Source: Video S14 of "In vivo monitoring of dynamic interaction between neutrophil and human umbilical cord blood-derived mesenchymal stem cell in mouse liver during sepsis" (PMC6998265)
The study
The authors inject human umbilical cord blood-derived mesenchymal stem cells (hUCB-MSCs) into mice, induce a sepsis-like state with lipopolysaccharide (LPS), and use two-photon intravital imaging of the liver of living, anaesthetised mice to watch host cells and the injected cells.

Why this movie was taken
It belongs to the part on hepatic stellate cells (HSCs), in the LPS condition. A CX3CR1-GFP+/- mouse received hUCB-MSCs by vein, then LPS (0.5 mg/kg, intraperitoneal) 24 h later; imaging began about 6 h after LPS. Green: CX3CR1-GFP cells, which the authors identify as resident HSCs. Red: CellTracker CMTPX, the dye loaded into the hUCB-MSCs. Blue is probably second harmonic generation (fibrillar collagen), as in a related figure; the white spots are not explained. Single panel; stacks with 1 µm steps over 40 µm depth, every 60 s; printed clock 0 to 40 min. Scale bar 20 µm.

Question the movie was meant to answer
How do the shape and position of the green cell behave over time under LPS, and how does the red label relate to it?

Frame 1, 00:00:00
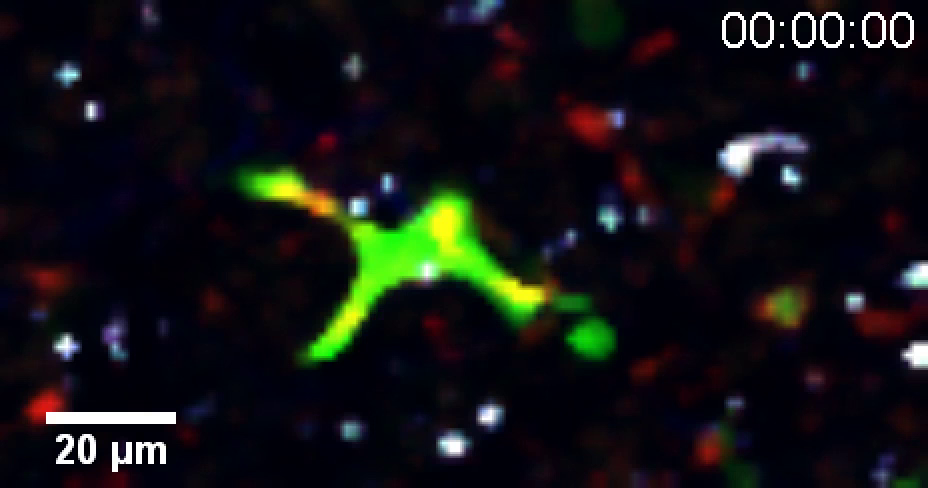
The CX3CR1-GFP cell sits in liver tissue about 6 h after LPS, with long processes extended. It spans nearly 50 µm, with a broad body, three main arms and a blunt protrusion. The arms curve around dark, unlabelled spaces that are probably occupied by hepatocytes or sinusoids.

The authors identify it as a hepatic stellate cell. These cells are pericytes in the space of Disse, between sinusoidal endothelium and hepatocytes; they store vitamin A, embrace the sinusoids and can contract. LPS could reach them through cytokines from Kupffer cells, or directly through TLR4, which quiescent rat stellate cells express only weakly (PMC3857241). CX3CR1 also marks monocytes, macrophages and dendritic cells in liver (PMC10945343), so shape and reporter alone do not settle identity.

CMTPX, loaded into the hUCB-MSCs, is brightest in patches in the protrusion and along all three arms, and a fainter signal joins these through the arms and body. Elsewhere it appears as small scattered pieces, with no obvious intact MSC. The cell may have taken up MSC-derived material, but closely apposed fragments could look the same, especially if the stack is projected. Autofluorescence is less likely: the paper's recording without MSCs shows the multichannel white spots but almost no signal confined to the CMTPX channel, although display settings may differ. A rounded GFP-positive body about 7 µm across lies just beyond one arm; it could be a separate leukocyte or part of this cell out of plane.

The movie now tests whether the arms hold, retract or probe, whether the cell migrates, and whether the CMTPX travels with it.

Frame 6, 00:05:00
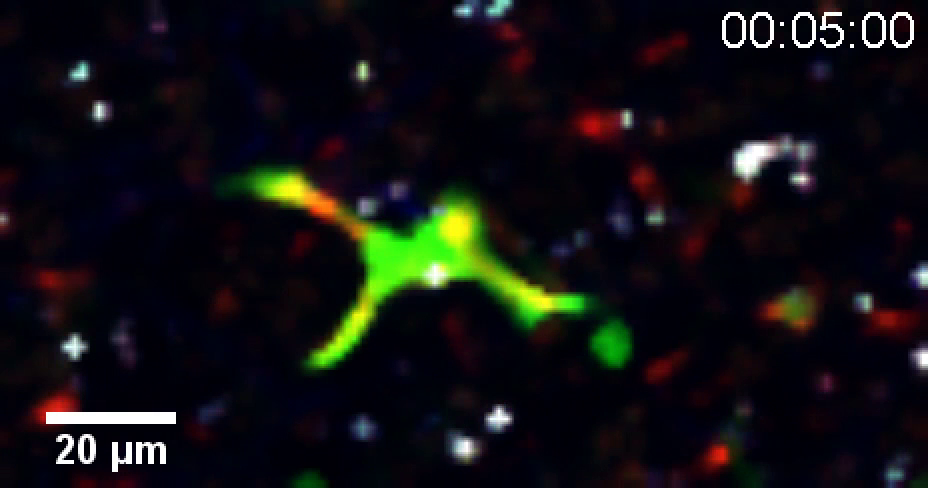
The cell is probing with its arm tips while its body stays anchored. The whole field, including the scattered spots, shifts together by about 1.5 µm, so that part is tissue drift and not migration. Against this drift, the arm tip farthest from the rounded body gains a thin, faint extension of about 3 µm, mostly between 2 and 4 min, while the lower arm holds. The opposite arm's small side branch, dim and apparently detached at the start, brightens and becomes continuous with it by 3 min, either by growing or by tilting into view. Such process remodelling over minutes is probably actin-driven; it also fits a dendritic or macrophage-like cell, so identity remains open.

CMTPX stays with the cell but is not fixed in place. The patch in the protrusion rounds up, as packaged internal cargo might, while the one in the middle of the lower arm loses brightness and spreads along that arm. The faint CMTPX edge in the extending arm also advances by 1 to 2 µm. This fits material carried in the cytoplasm, although it does not prove uptake. The rounded GFP-positive body moves about 2 µm away and changes outline, which favours a separate cell. Another dim GFP body at the field edge is gone by 2 min, so GFP-positive cells are probably passing through.

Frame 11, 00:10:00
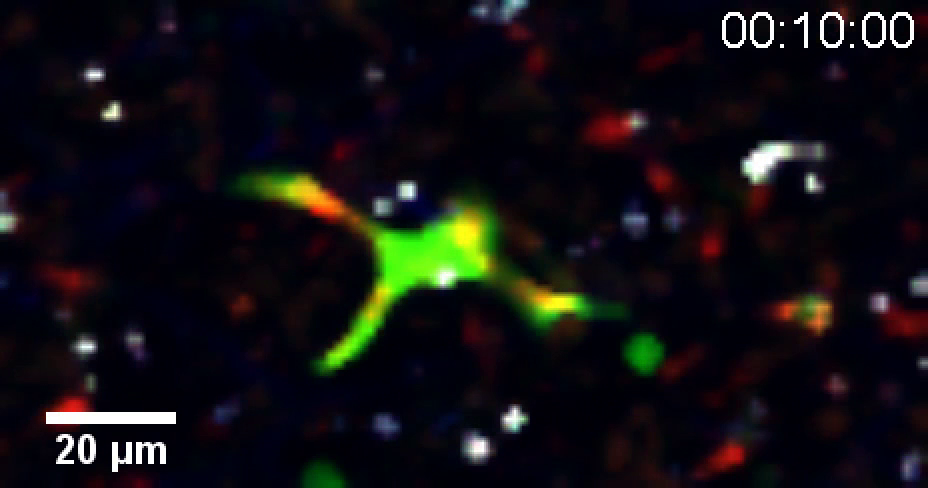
The cell keeps its body and two of its arms in place and probes with one arm only. After the shared tissue drift of about 2 µm is removed, the body, the lower arm and the tip of the arm that extended earlier hold position, so there is no migration. The opposite arm sends out a thin, faint extension of about 3 µm in the last two minutes, while its shaft narrows where it joins the body. GFP in that shaft falls to less than half, with the steepest drop between 5 and 6 min, and CMTPX there falls by about half as well. Loss of both labels points to a thinning shaft or one tilting out of focus.

The rounded GFP-positive body moves steadily about 3 µm farther away and becomes rounder, whereas a second one, which becomes visible at the field edge at 5 to 6 min, only drifts. The first is therefore probably a separate, slow leukocyte, and the extension toward it does not show contact.

The CMTPX patch in the protrusion stays in place but regains a tail toward the body, which weakens the reading of compact cargo. In the lower arm the signal sharpens abruptly at 6 min into a spot near the arm's base, about 3 µm closer to the body than the earlier mid-arm patch. Material may have moved inward within the arm, or separate pieces may have changed in brightness.

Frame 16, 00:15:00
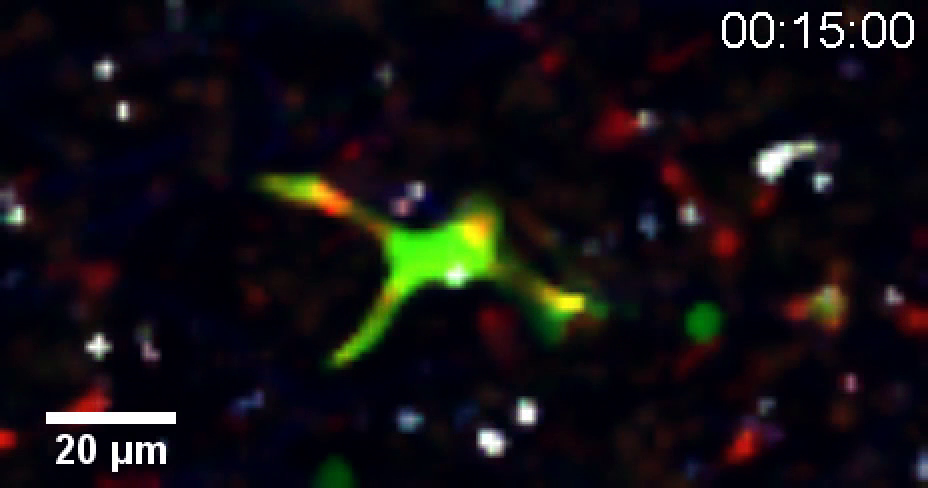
The anchored cell begins to pull back the fine extensions it made earlier, so its probing looks reversible. Against a further shared tissue drift of about 2 µm, the body and lower arm hold. The thin extension on the arm nearest the rounded cell fades and shortens by about 4 µm, mostly in the last two minutes. The tip that extended first holds until about 12 min and then loses 1 to 1.5 µm of GFP, while its faint CMTPX edge stays out, so that withdrawal is only starting. Local actin turnover could produce this, although loss of focus could exaggerate it in such dim processes.

The rounded GFP-positive body moves only about 1.3 µm in two minutes, then speeds up to roughly 3 to 4 µm/min, ending about 8 µm farther away along a curved path. "Slow leukocyte" therefore undersold it: this is probably a crawling monocyte-lineage cell, far too slow for free blood flow. The retracting process shows no contact with it.

The CMTPX patches in the protrusion and in the two upper arms keep their places. The spot at the base of the lower arm brightens and dims from frame to frame while its centre shifts about 1 µm toward the body, a weak hint of inward movement.

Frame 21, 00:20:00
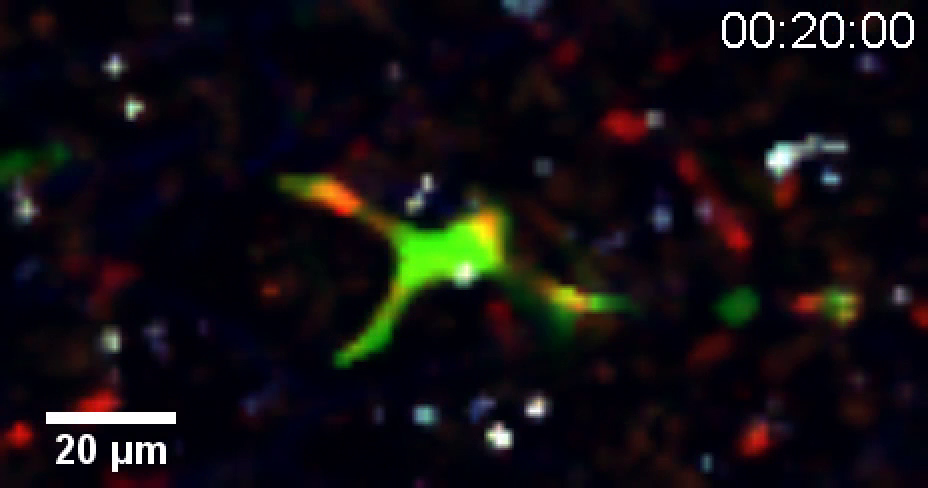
The anchored cell reverses part of its probing: the arm nearest the rounded GFP-positive cell re-extends while the opposite arm keeps shortening. After about 1.5 µm of shared drift is removed, the body and lower arm tip hold. The re-extending arm gains roughly 3 µm, almost all in the first one to two minutes, then stays out, although its shaft remains faint, with a dim GFP veil beside it. The other tip withdraws gradually by about 2 µm, and its CMTPX edge starts to follow. Each arm is probably regulated locally by actin turnover, without pulling the body.

The protrusion's GFP edge also recedes while its CMTPX patch holds position. GFP is fading generally, though: the rounded cell has lost about half its brightness in ten minutes. Part of this recession may therefore be dimming, and it does not settle where the patch sits.

The rounded cell slows to about 1 µm/min, a stop-and-go pattern that supports crawling. The arm points toward it but stays about 12 µm short, so guidance is unproven. Meanwhile the second rounded cell disappears by 18 min, and another GFP-positive cell appears at a different edge from about 17 min and elongates; other CX3CR1 cells are thus moving through the imaged volume while this one stays put.

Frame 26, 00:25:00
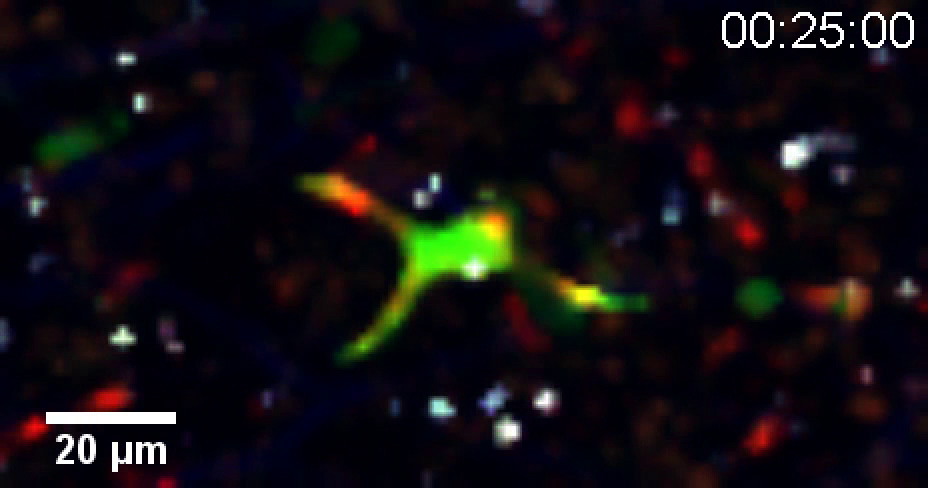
The anchored cell settles into a quieter phase while other CX3CR1-GFP cells move slowly around it. After about 1.6 µm of shared drift is removed, its body holds. The arm pointing toward the rounded cell stays out, within about 1 µm, so that extension has been stable for several minutes. The opposite tip continues its slow withdrawal, by another 1.5 to 2 µm, and the lower arm thins near its end without shortening, perhaps as cytoplasm leaves it. Remodelling is thus still local to each arm.

The faint CMTPX edge in the withdrawing arm moves back by nearly 2 µm together with the GFP edge. Two labels retreating together make a real withdrawal more likely, and suggest that some CMTPX lies in or on the arm itself. The brighter patches stay in place; the one in the arm nearest the rounded cell overlaps GFP more strongly, which fits uptake but also a small focus change.

The rounded cell creeps only about 2 µm, nearing a CMTPX-bearing patch; it stays about 13 to 14 µm from the arm. The elongated cell advances roughly 1 µm/min alongside a faint strand of the probable collagen signal, and another dim GFP-positive cell enters from about 23 to 24 min. No vessel label shows whether they are in sinusoids; their pace is well below the roughly 7 to 36 µm/min reported for patrolling monocytes in vessels of other organs (PMC5742122).

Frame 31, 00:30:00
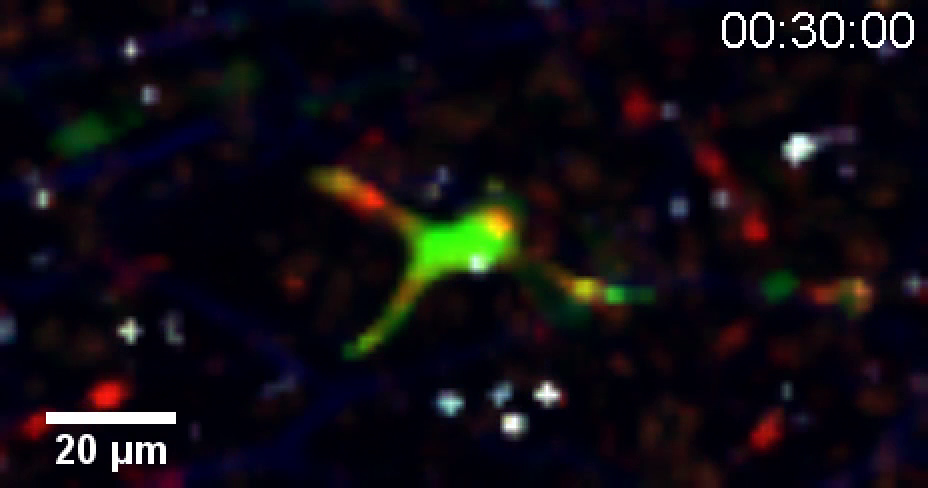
The anchored cell keeps its shape under LPS while remodelling mainly one arm. After about 1 µm of shared drift is removed, its body, lower arm and the arm toward the rounded cell hold. The opposite tip continues its slow withdrawal, by about 1 to 1.5 µm, with its CMTPX edge following.

In that withdrawing arm, the CMTPX patch narrows and its centre shifts 1 to 2 µm toward the body, as if carried inward, though loss of its distal part would look the same. In the arm that holds, the patch dims and a separate GFP bead appears distal to it. This weakens the compact-cargo reading there. The probable collagen signal strengthens meanwhile, so a change in focal depth may contribute.

The rounded cell creeps about 2.5 µm away toward the separate CMTPX patch, without touching it. The elongated cell advances about 3 µm, mostly before 27 to 28 min, then stalls. The dim newcomer apparently travels about 14 µm toward it, with the largest jump between 26 and 28 min, although two cells could explain that jump. A thin GFP strand also becomes faintly visible from about 27 min and then stays in place. Motility thus belongs to the passing CX3CR1 cells.

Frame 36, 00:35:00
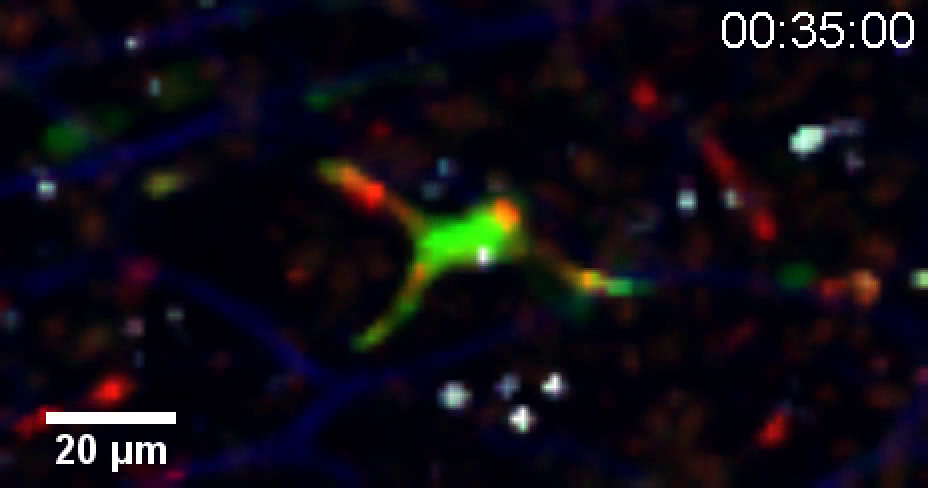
The anchored cell still holds its place, and its inward pull has paused. After about 1 µm of shared drift is removed, the body and the lower arm tip hold, and so does the opposite tip that had been withdrawing. The CMTPX patch in that arm moves no further inward, so the hint of transport toward the body gains no support. GFP recedes around the protrusion, leaving its patch more exposed at the cell edge. Cytoplasm could be leaving a seated or attached fragment, but the rounded cell is also fading while the collagen signal strengthens, so a change in depth may account for much of it. In the arm toward the rounded cell, the distal GFP bead fades at 32 to 33 min and returns, probably through focus as well.

The rounded cell creeps about 2 µm and now appears to abut the separate CMTPX patch, though contact in depth is unproven. The dim newcomer apparently continues for roughly 12 µm toward the elongated cell and comes close to its dim leading end, while the elongated cell's bright part slips back about 4 µm toward the field edge. They may be passing or meeting in the same tissue space. The thin strand sharpens, and from about 31 to 32 min a small body carrying both labels comes up in one place, more like a resident structure entering focus than a crawling cell.

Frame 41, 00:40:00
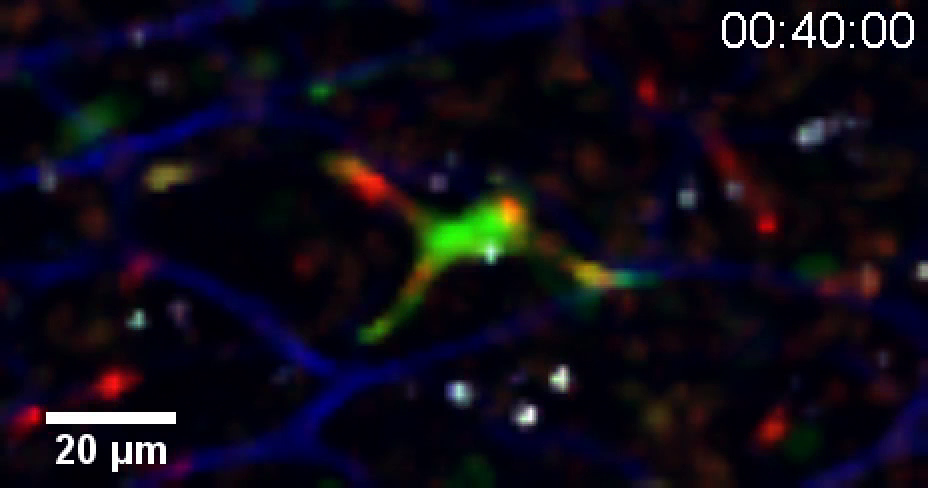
The anchored cell ends the movie as it began: in place, arms extended, with CMTPX still in or against it. After about 1 µm of shared drift is removed, its body and all three arms hold. GFP brightness varies relative to CMTPX in the arm toward the rounded cell without net growth or lasting transport. GFP keeps fading in the anchored and rounded cells while the collagen signal and the thin GFP strand brighten. This suggests that the imaged depth is gradually shifting, which may also have exaggerated some earlier "withdrawal". CMTPX persists all along the dimmed arms, at levels too high relative to GFP to be leakage from it, judging by the rounded cell, where bright GFP came with almost no CMTPX signal.

Around it, the rounded cell creeps another 2 µm or so and looks dimmer and flatter beside the separate CMTPX patch, without visibly taking it up. The elongated cell reverses again, moving about 4 to 5 µm inward, which fits back-and-forth crawling. The double-labelled body and thin strand only drift, so both now look more resident than crawling. Two dim GFP patches appear late, perhaps from depth.

Over 40 minutes, LPS thus coincides with local arm remodelling rather than migration; without an untreated comparison at this scale, causation is unproven. Stable association with CMTPX is supported, but uptake and cell identity remain open.

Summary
About 6 h after LPS, one CX3CR1-GFP cell stays anchored while its arms remodel independently, probably through local actin turnover. From 0 to 10 min it sends out fine tips, and from about 5 min the shaft of the arm nearest a rounded GFP-positive cell thins or tilts away and stays faint. That arm's extension pulls back at 14 to 15 min, re-extends and holds from about 16 min. The opposite tip withdraws from about 13 to 30 min, ending roughly 4 µm shorter than at the start by GFP but only about 1 µm by CMTPX. GFP also recedes from the protrusion. GFP fades in the anchored and rounded cells while collagen and a GFP strand brighten, so a shift in imaged depth probably exaggerates these losses. The body moves about 10 µm, but neighbouring spots share that drift, so it does not migrate.

CMTPX persists in or against the cell throughout. Meanwhile the rounded cell, probably a leukocyte, travels about 25 µm relative to the tissue, fastest at 13 to 15 min, and ends beside a separate CMTPX-bearing patch. An elongated GFP-positive cell moves back and forth, and a dim one approaches it. Sessile and motile CX3CR1 cells thus share this tissue.

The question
The movie answers this partly. For position the answer is clear: at 0, 10, 20, 30 and 40 min the cell keeps its place relative to tissue landmarks. For shape, it keeps a branched form while its tips extend and retract by a few micrometres; 0, 10, 20 and 30 min show this best, before the depth change is strongest. CMTPX overlaps the cell in every frame. The patches in the protrusion and the far arm stay within about 2 µm; the one in the arm nearest the rounded cell has its centre 2 to 3 µm farther out by 10 min as the shaft fades; and in the lower arm the signal shifts 3 to 4 µm toward the body by 15 min. A fainter signal fills the arms and follows the far tip out and back. That supports stable association with some redistribution, not proven uptake or transport. One cell cannot show that LPS causes this. In a companion recording without LPS, a CMTPX-bearing CX3CR1-GFP cell migrates about 13 µm in 51 min, but it is also only one cell.

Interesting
First, the cell may be a macrophage. Liver capsular macrophages are strongly CX3CR1-positive and Kupffer cells are not (PMC6877662). The authors' own capsular-macrophage movie shows branched cells in a dense collagen mesh, whereas their stellate-cell movie shows branched cells among thinner strands, closer to this scene. Capsular identity is therefore possible but not favoured, and another macrophage or a dendritic cell remains open. Depth from the capsule, F4/80, desmin and an Lrat lineage reporter would test it.

Second, CMTPX behaves in two ways: bright patches mostly stay put, while a faint signal extends and retracts with the far arm tip. Some label may be in the cytoplasm or on the membrane and the rest in anchored cargo or attached debris. I am fairly sure of the co-movement but unsure where the patches sit. Single optical sections with a membrane marker, dye-free controls and human-specific staining would separate these.

Third, the rounded cell pauses, bursts and ends beside CMTPX-bearing material, near a probable collagen fibre that also runs by the anchored cell's arm. It averages under 1 µm/min, against about 3 µm/min for mobile CX3CR1-GFP cells in non-fibrotic mouse liver (PMC10945343). It may be surveying or following a tissue path. I am confident of the motion, but not of guidance or contact. Vessel labelling, three-dimensional tracking of many cells and CX3CR1 or integrin blockade would test this.

